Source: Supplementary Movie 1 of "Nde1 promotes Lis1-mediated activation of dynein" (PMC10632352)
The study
The authors rebuild the dynein transport machinery from purified proteins (no cells) and test how human Lis1 and Nde1 affect its assembly and movement. The complex, wtDDR, is wild-type human dynein, pig brain dynactin and the mouse cargo adaptor BicDR1.

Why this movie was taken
It compares wtDDR across combinations of the two regulators. Microtubules are fixed to the glass and unlabelled, so they are not seen. White spots are BicDR1 tagged with mNeonGreen; all other proteins are unlabelled. Single-molecule TIRF imaging. Six panels: columns 0, 20 and 2000 nM Nde1; rows 0 (top) and 100 nM (bottom) Lis1. These are the printed labels; the supplement's description gives 0-50 nM Lis1 and 0-1,000 nM Nde1, and the paper does not explain the difference. Printed clock 0 to 99.8 s, 500 frames, so about 0.2 s apart. Scale bar 20 µm.

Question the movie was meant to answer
Does the number or movement of BicDR1 spots along microtubules differ with Lis1 and Nde1 concentration, and how?

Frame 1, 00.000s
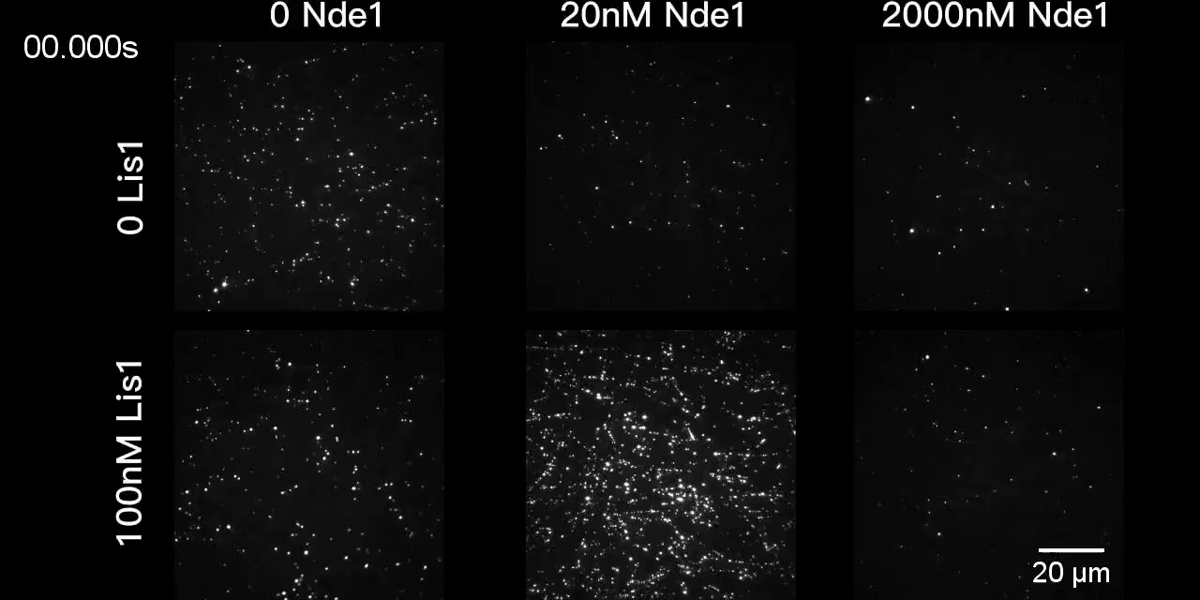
Dynein is a minus-end-directed microtubule motor that, in other work, is largely autoinhibited on its own: its two motor domains fold against each other in the "phi" form. It becomes processive when an adaptor such as BicDR1 joins it to dynactin, and BicDR1 can recruit two dyneins per dynactin. Lis1 binds the motor domain and is thought to favour the open form, easing assembly. Nde1 binds both Lis1 and the dynein intermediate chain, so it could deliver Lis1 to dynein. Its site on that chain overlaps the one used by dynactin's p150 subunit, so excess Nde1 could also block assembly. The experiment tests this balance.

At the start, BicDR1 is already on the surface in every mixture, but by far the most is found with 20 nM Nde1 plus 100 nM Lis1, where spots line up in rows that trace the unseen microtubules. Without Lis1, 20 nM Nde1 leaves fewer spots than no Nde1, and 2000 nM leaves few with or without Lis1. Lis1 alone gives a density similar to neither regulator. This suggests that Nde1 helps only with Lis1 present and at low dose. One frame cannot separate walking complexes from stalled or glass-stuck BicDR1, so motility remains open.

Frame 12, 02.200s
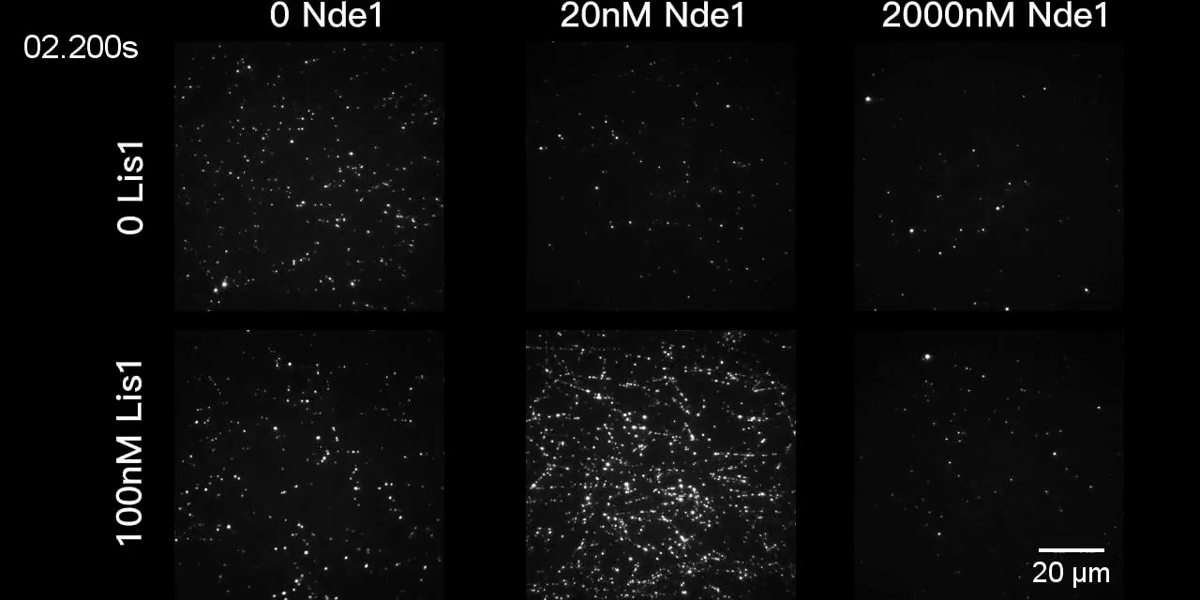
Dynein–dynactin–BicDR1 complexes are walking in the Lis1 plus 20 nM Nde1 mixture. Within rows that stay put, some BicDR1 spots advance smoothly in one direction; one in the left half travels about 2.4 µm along a horizontal microtubule in these 2.2 s, close to 1.1 µm/s. That is a motor's steady progress rather than diffusion or chance landing. Dynein walks toward minus ends, so such runs point to the minus end of each unseen microtubule. With Lis1 alone, one complex right of centre also starts a slower run, so walking is not unique to the dense mixture.

Many of the brightest spots hold position, probably stalled complexes or BicDR1 stuck to glass or clustered, so spot number overstates the number of walkers. With 2000 nM Nde1, most of the few bright spots are likewise stationary and a few vanish. The ranking of the mixtures is unchanged, which supports a difference in how many complexes form or bind microtubules; two seconds are too short to compare speeds.

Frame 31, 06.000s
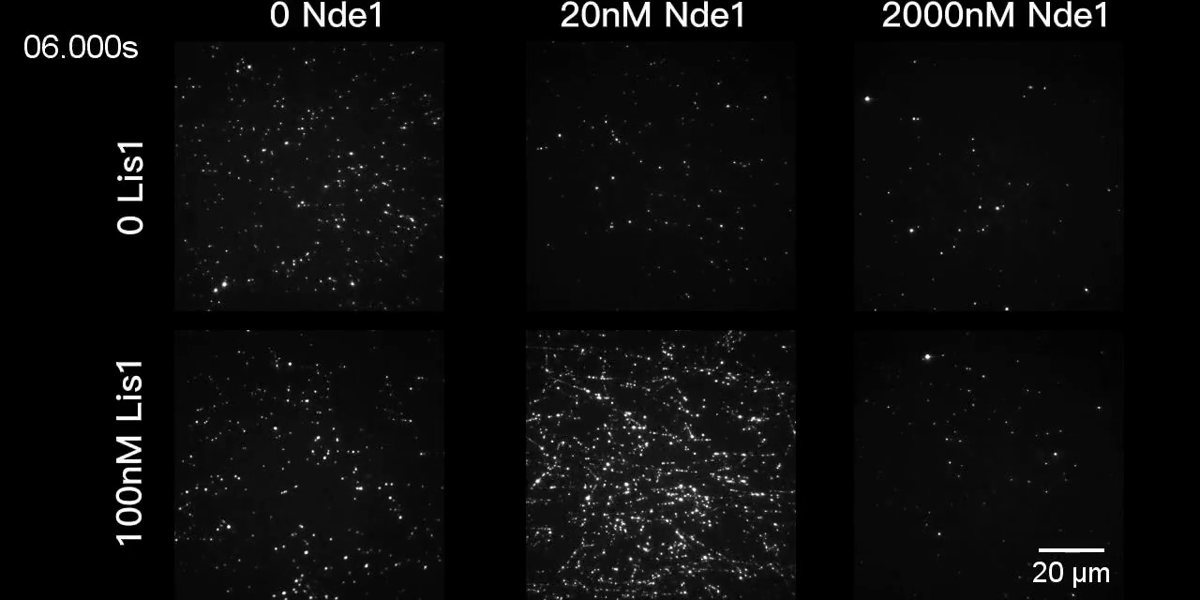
The Lis1 plus 20 nM Nde1 mixture is holding a dynamic steady state: complexes walk along their microtubules while total BicDR1 occupancy stays about the same. On one upper row a BicDR1 spot moves about 3 µm in 3.4 s, near 0.9 µm/s, and elsewhere gaps fill and neighbours close into nearly continuous lines. Movement and landing are therefore probably balanced by departure and bleaching, which fits a large pool of assembled complexes.

Active complexes also form without both regulators. With Lis1 alone, one BicDR1 spot right of centre keeps walking at about 0.75 µm/s, and with neither regulator one left of centre creeps steadily at about 0.25 µm/s. Lis1 or Nde1 is thus not strictly needed for a complex to walk, though most bright spots in these mixtures stay fixed. With 2000 nM Nde1 and no Lis1, a few new spots appear among stationary ones, so binding is rare but not abolished. These could be landings of the few complexes that assemble, or BicDR1 sticking to glass; they do not show whether excess Nde1 competes with p150.

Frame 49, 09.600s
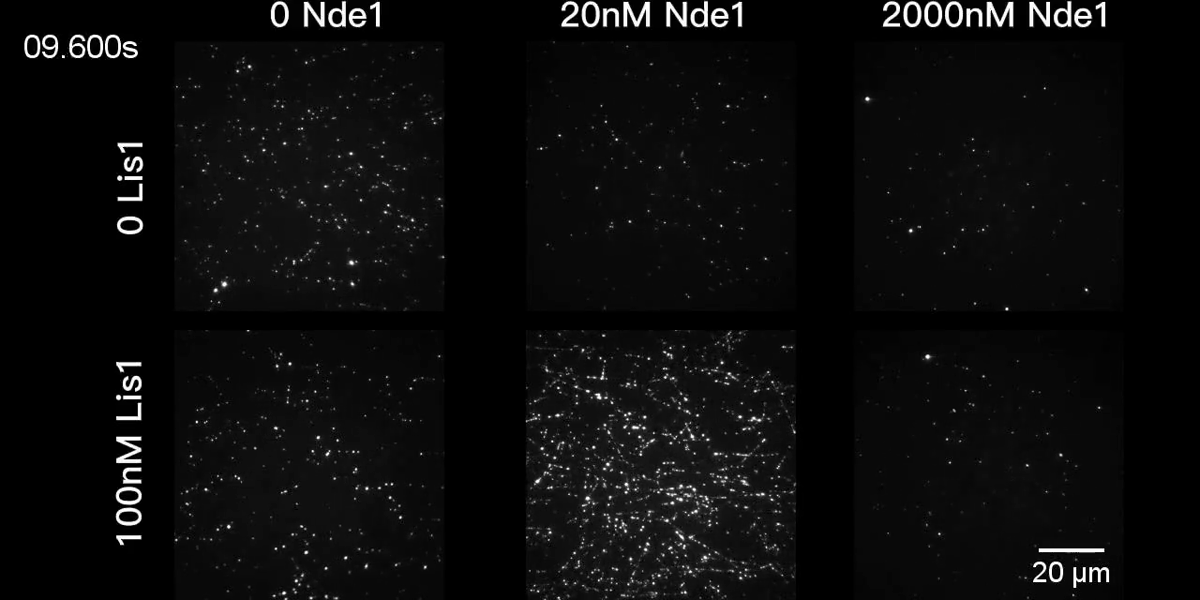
Complexes keep walking in the Lis1 plus 20 nM Nde1 mixture while occupancy shows no clear rise or fall; near the bottom of the field one BicDR1 spot covers about 3.5 µm in 3.6 s. Short chains break up and re-form around such runs, so arrivals probably keep pace with losses over nearly 10 s. Many bright spots still have not moved, so high occupancy does not mean every complex is walking.

Excess Nde1 lowers the number of active complexes without disabling every one. With 2000 nM Nde1 plus Lis1, a BicDR1 spot that has walked nearly 5 µm at about 1 µm/s ends its run by 8 s. With 2000 nM Nde1 and no Lis1, several spots present at 6 s, including a close pair near the middle of the field, are gone by now; the brighter of the pair shifted more than 1 µm first, so it was loosely held rather than glued down. With neither regulator, a bright BicDR1 spot appears at about 8 to 9 s and stays, consistent with a landing or an adsorbed cluster. With Lis1 alone, the walker right of centre finishes a run of about 6 µm.

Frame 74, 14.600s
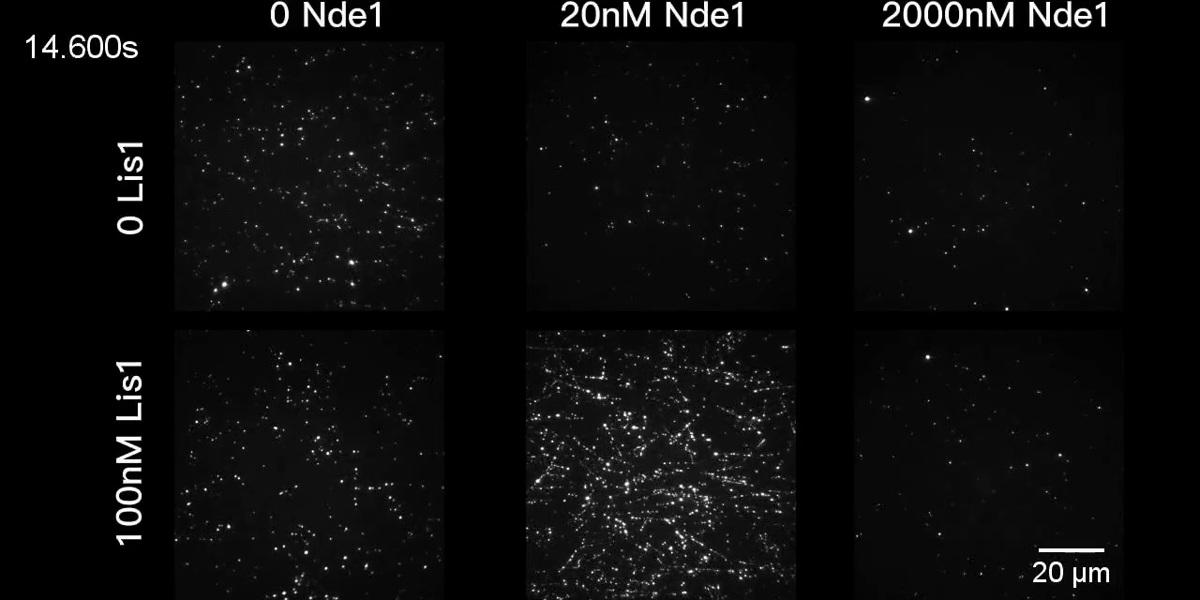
The Lis1 plus 20 nM Nde1 mixture keeps its microtubules heavily occupied because several complexes use each track at once. On the oblique microtubule at the upper left, successive BicDR1 spots all move the same way, toward the end nearer the centre, where bright BicDR1 is held. One-way traffic that piles up at one end is what a minus-end-directed motor should produce, so that end is probably the minus end. Individual complexes differ in speed: one near the left edge advances at about 0.5 µm/s, while others cross the same distance in half the time. Chains therefore open and close as faster walkers catch slower or held ones, with no clear net gain or loss.

With 2000 nM Nde1 and no Lis1, a few faint BicDR1 spots are now present near the middle of the field that were absent or much weaker at 9.6 s, while most of the brightest ones stay fixed. Binding there is sparse but continues. Adding Lis1 at this Nde1 dose still does not restore occupancy, so excess Nde1 appears to outweigh Lis1's help, by a mechanism the movie does not reveal.

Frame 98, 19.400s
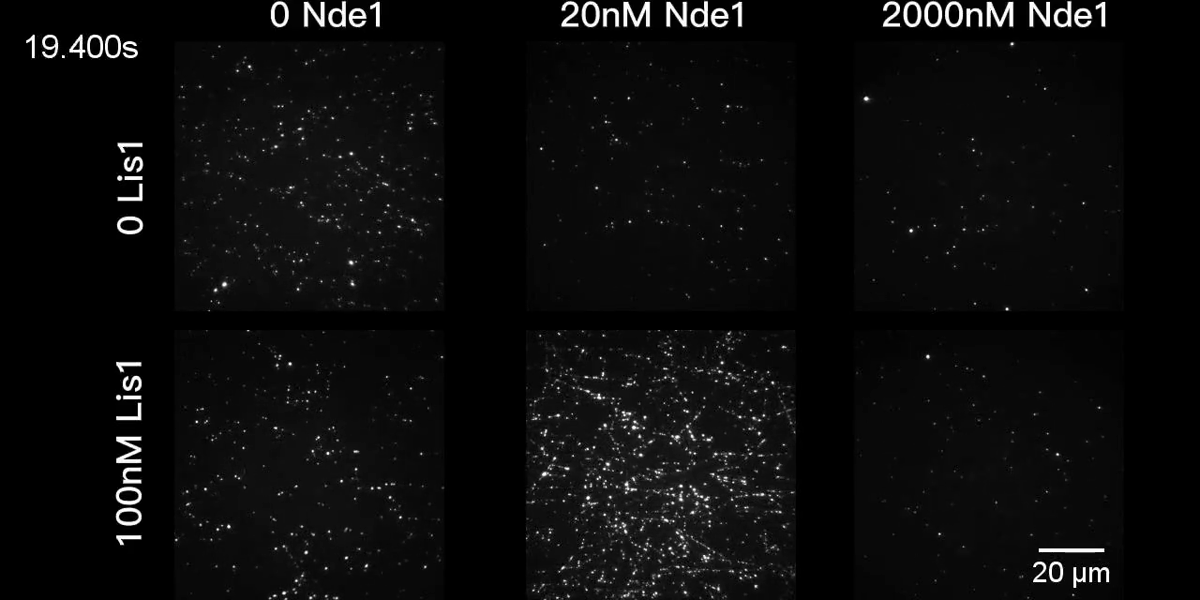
Traffic on individual microtubules rises and falls in the Lis1 plus 20 nM Nde1 mixture while total occupancy stays similar. The oblique microtubule near the right edge carries roughly half as much BicDR1 again as at 14.6 s, because several complexes are on it together, all moving inward from the edge of the field. On a horizontal row right of centre another complex walks at about 1 µm/s toward the right edge. Tracks thus fill mainly by complexes landing and walking in, and neighbouring microtubules can carry traffic in opposite directions because they lie with opposite polarity. Bright, fixed BicDR1 spots persist among the walkers.

With 20 nM Nde1 and no Lis1, one BicDR1 spot near the left edge completes a run of about 3.4 µm at roughly 0.7 µm/s, so the few complexes in this mixture can be active. With 2000 nM Nde1 and no Lis1, a bright BicDR1 spot appears at the top edge at about 18 s, another sign that binding is rare but not abolished. The occupancy ranking is unchanged.

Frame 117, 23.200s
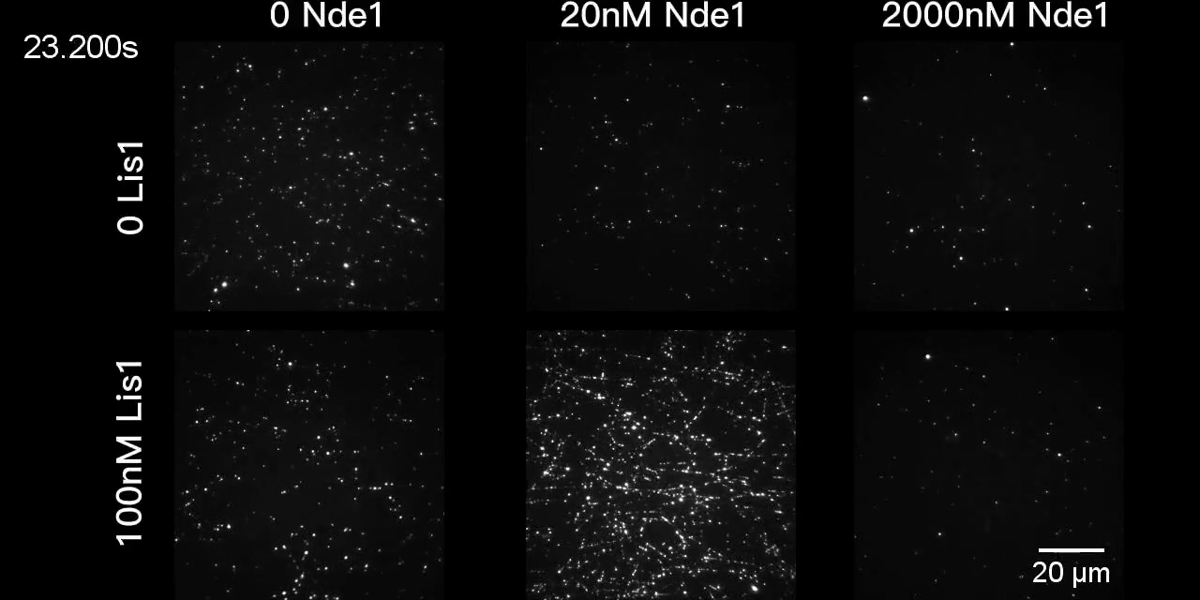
In the Lis1 plus 20 nM Nde1 mixture, complexes keep walking along their microtubules while BicDR1 occupancy stays high. Just left of centre one BicDR1 spot covers about 4.6 µm at 1.4 µm/s, and on the oblique track near the right edge several slower complexes continue inward together. Fast and slow complexes share the same field, so speed varies between complexes, perhaps because some carry one dynein and others two, or because slower neighbours block the way; the movie does not tell these apart. A very bright BicDR1 spot flickers near the bottom right from about 19 s and is fixed there by 21 s, more like a cluster settling on the surface than a walking complex.

With neither regulator, the spots neither thin out nor change suddenly in brightness, so that mixture holds its moderate density. With 2000 nM Nde1 and no Lis1, a bright spot appears in the lower half at about 21 s among fixed ones, again showing rare binding. The two regulators together still stand apart in occupancy only at low Nde1.

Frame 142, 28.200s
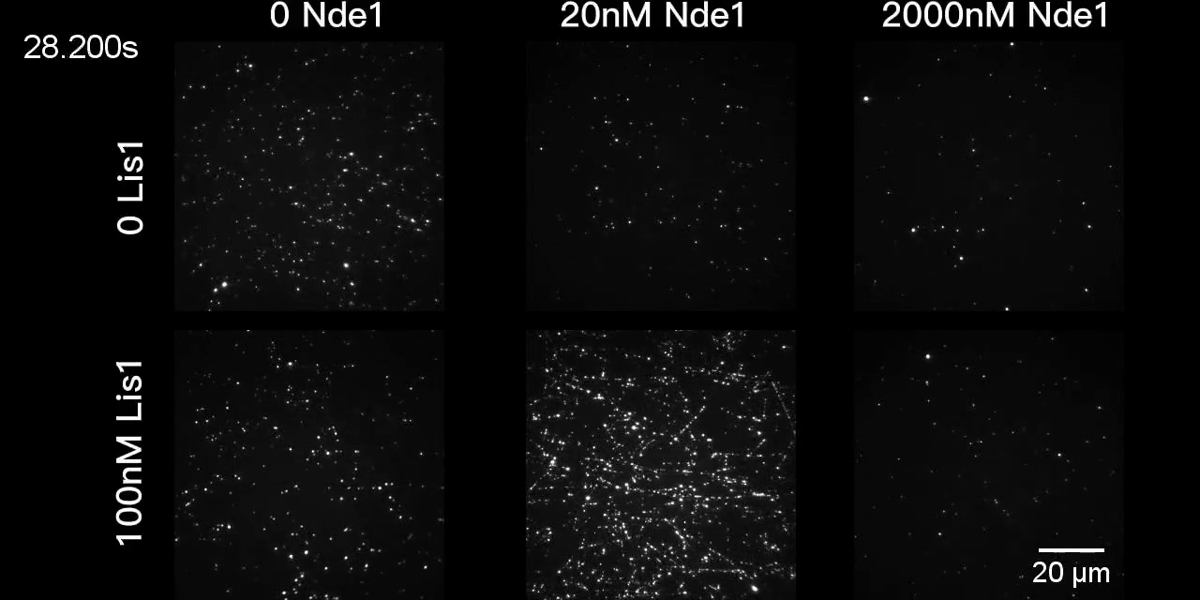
A single microtubule in the Lis1 plus 20 nM Nde1 mixture can carry several walking complexes at once. Near the right edge, BicDR1 forms a closely beaded line along an oblique track more than 10 µm long. The complexes on it all move inward from the edge, at speeds from a few tenths of a micrometre per second up to about 1 µm/s, and a fast one enters at the edge near 27 s. The amount of BicDR1 on this track does not grow further over the interval, so the line is sustained traffic rather than a sudden loading. The oblique chain above the centre is also nearly filled, with complexes moving toward its upper end. Total occupancy stays similar.

With 20 nM Nde1 and no Lis1, a complex lands near the centre at about 26 s and walks roughly 3 µm by now at 1.4 µm/s, as fast as those in the dense mixture. Low-dose Nde1 alone therefore leaves few complexes, but those that assemble can be fully active. With 2000 nM Nde1 and no Lis1, a few weaker spots fade while the brightest mostly stay fixed, as expected for release or bleaching beside stuck material.

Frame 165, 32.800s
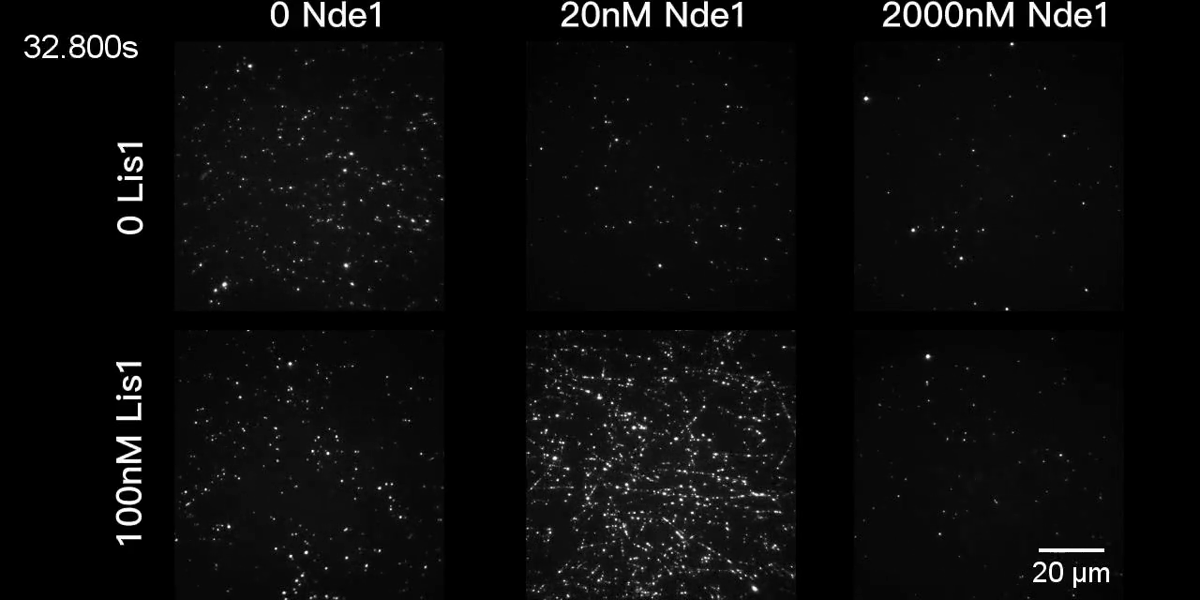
Microtubule polarity sets the traffic in the Lis1 plus 20 nM Nde1 mixture. On the horizontal row right of centre that carried a walker at 16 to 19 s, another complex walks about 4 µm in the same direction at 1 µm/s, and left of centre a third does nearly the same on its own track. Repeated runs one way along one path are expected of a minus-end-directed motor on a fixed microtubule. The right-edge track stays loaded, with the fast complex that entered near 27 s advancing inward past slower ones. Total occupancy stays high, so departures and bleaching are still being matched.

With 20 nM Nde1 and no Lis1, the fast walker near the centre ends its run at about 32 s after some 8.5 µm, a long processive run for so sparse a mixture. In the lower half of the same field a very bright BicDR1 spot appears at about 29.2 s and holds position, which looks like a landing of a cluster or a stalled complex, not processive transport. The mixtures keep their occupancy ranking.

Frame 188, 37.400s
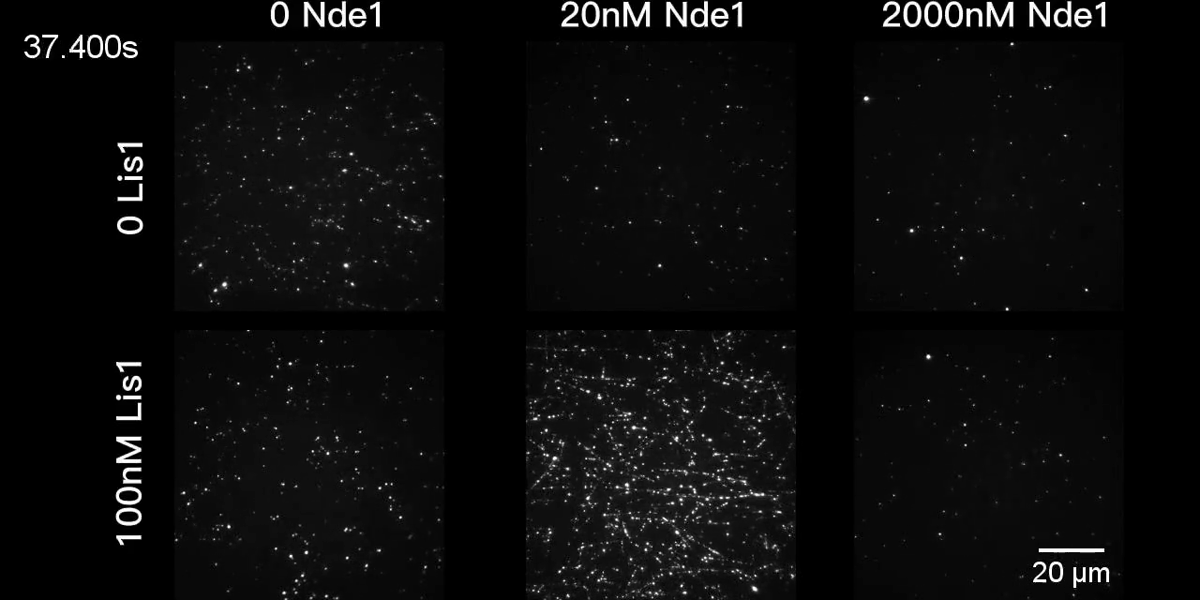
In the Lis1 plus 20 nM Nde1 mixture, traffic increases on some microtubules without changing the total load. Near the left edge, BicDR1 on an oblique track about 12 µm long rises by roughly a third, so a partly filled line becomes continuous by the end. Complexes on it walk toward its end nearer the centre of the field, where a bright spot is held, so arrivals probably queue behind earlier ones. Rows through the middle stay loaded.

Walking complexes are present in the sparse mixtures too. With neither regulator, a BicDR1 spot in the upper right walks steadily at about 0.6 µm/s along a horizontal microtubule, so complexes can assemble and move unaided. With Lis1 alone, a walker near the centre keeps going on a run already several micrometres long. With 2000 nM Nde1 and no Lis1, a spot near the right edge covers over 3 µm at about 0.8 µm/s, while most of the brightest ones stay put. Excess Nde1 therefore reduces how many complexes walk more clearly than how well each one walks.

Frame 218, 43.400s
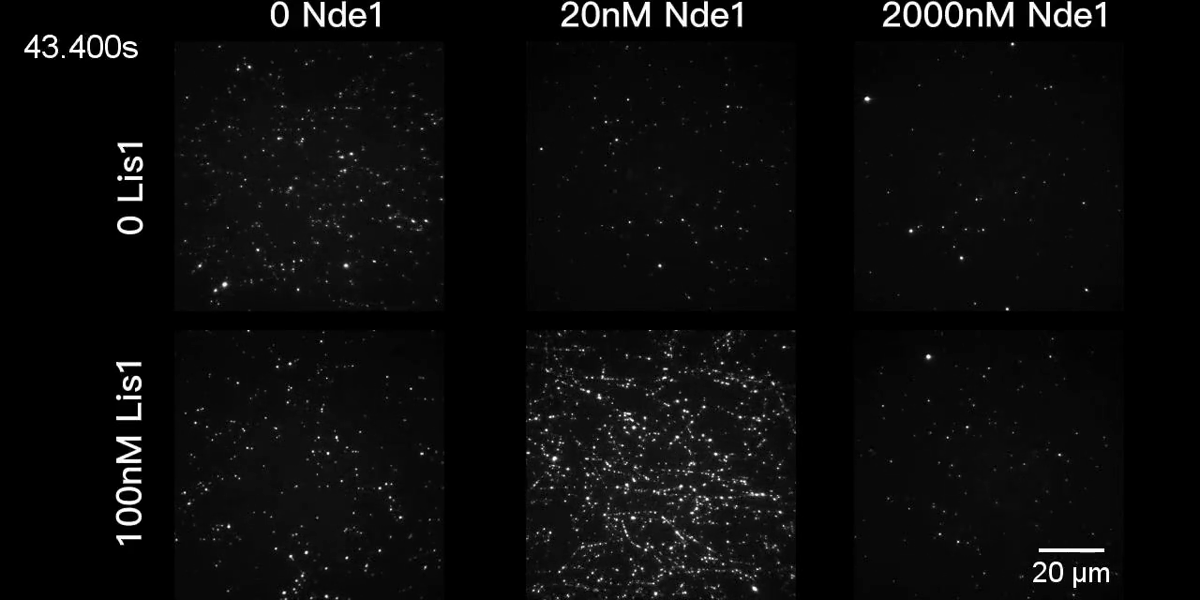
In the Lis1 plus 20 nM Nde1 mixture, complexes walk the length of their microtubules and are replaced, so the total BicDR1 load holds. Near the right edge, the fast complex that entered at 27 s reaches the inner end of its track by about 43 s, some 15 µm at close to 1 µm/s, and bright BicDR1 is held at that end. The track near the left edge loses about a fifth of its BicDR1 but stays loaded, so its extra traffic was a modest wave rather than a complete filling and emptying. Below and right of centre another complex starts a run at about 1.2 µm/s.

With Lis1 alone, the walker near the centre continues along the same microtubule, now well over 10 µm into its run. With neither regulator, the complex in the upper right also keeps going at about 0.6 µm/s. Single complexes therefore stay processive for many micrometres in both mixtures; what they lack relative to the dense mixture is numbers. With 2000 nM Nde1 and no Lis1, several weak spots in the lower half fade while the brightest mostly stay fixed.

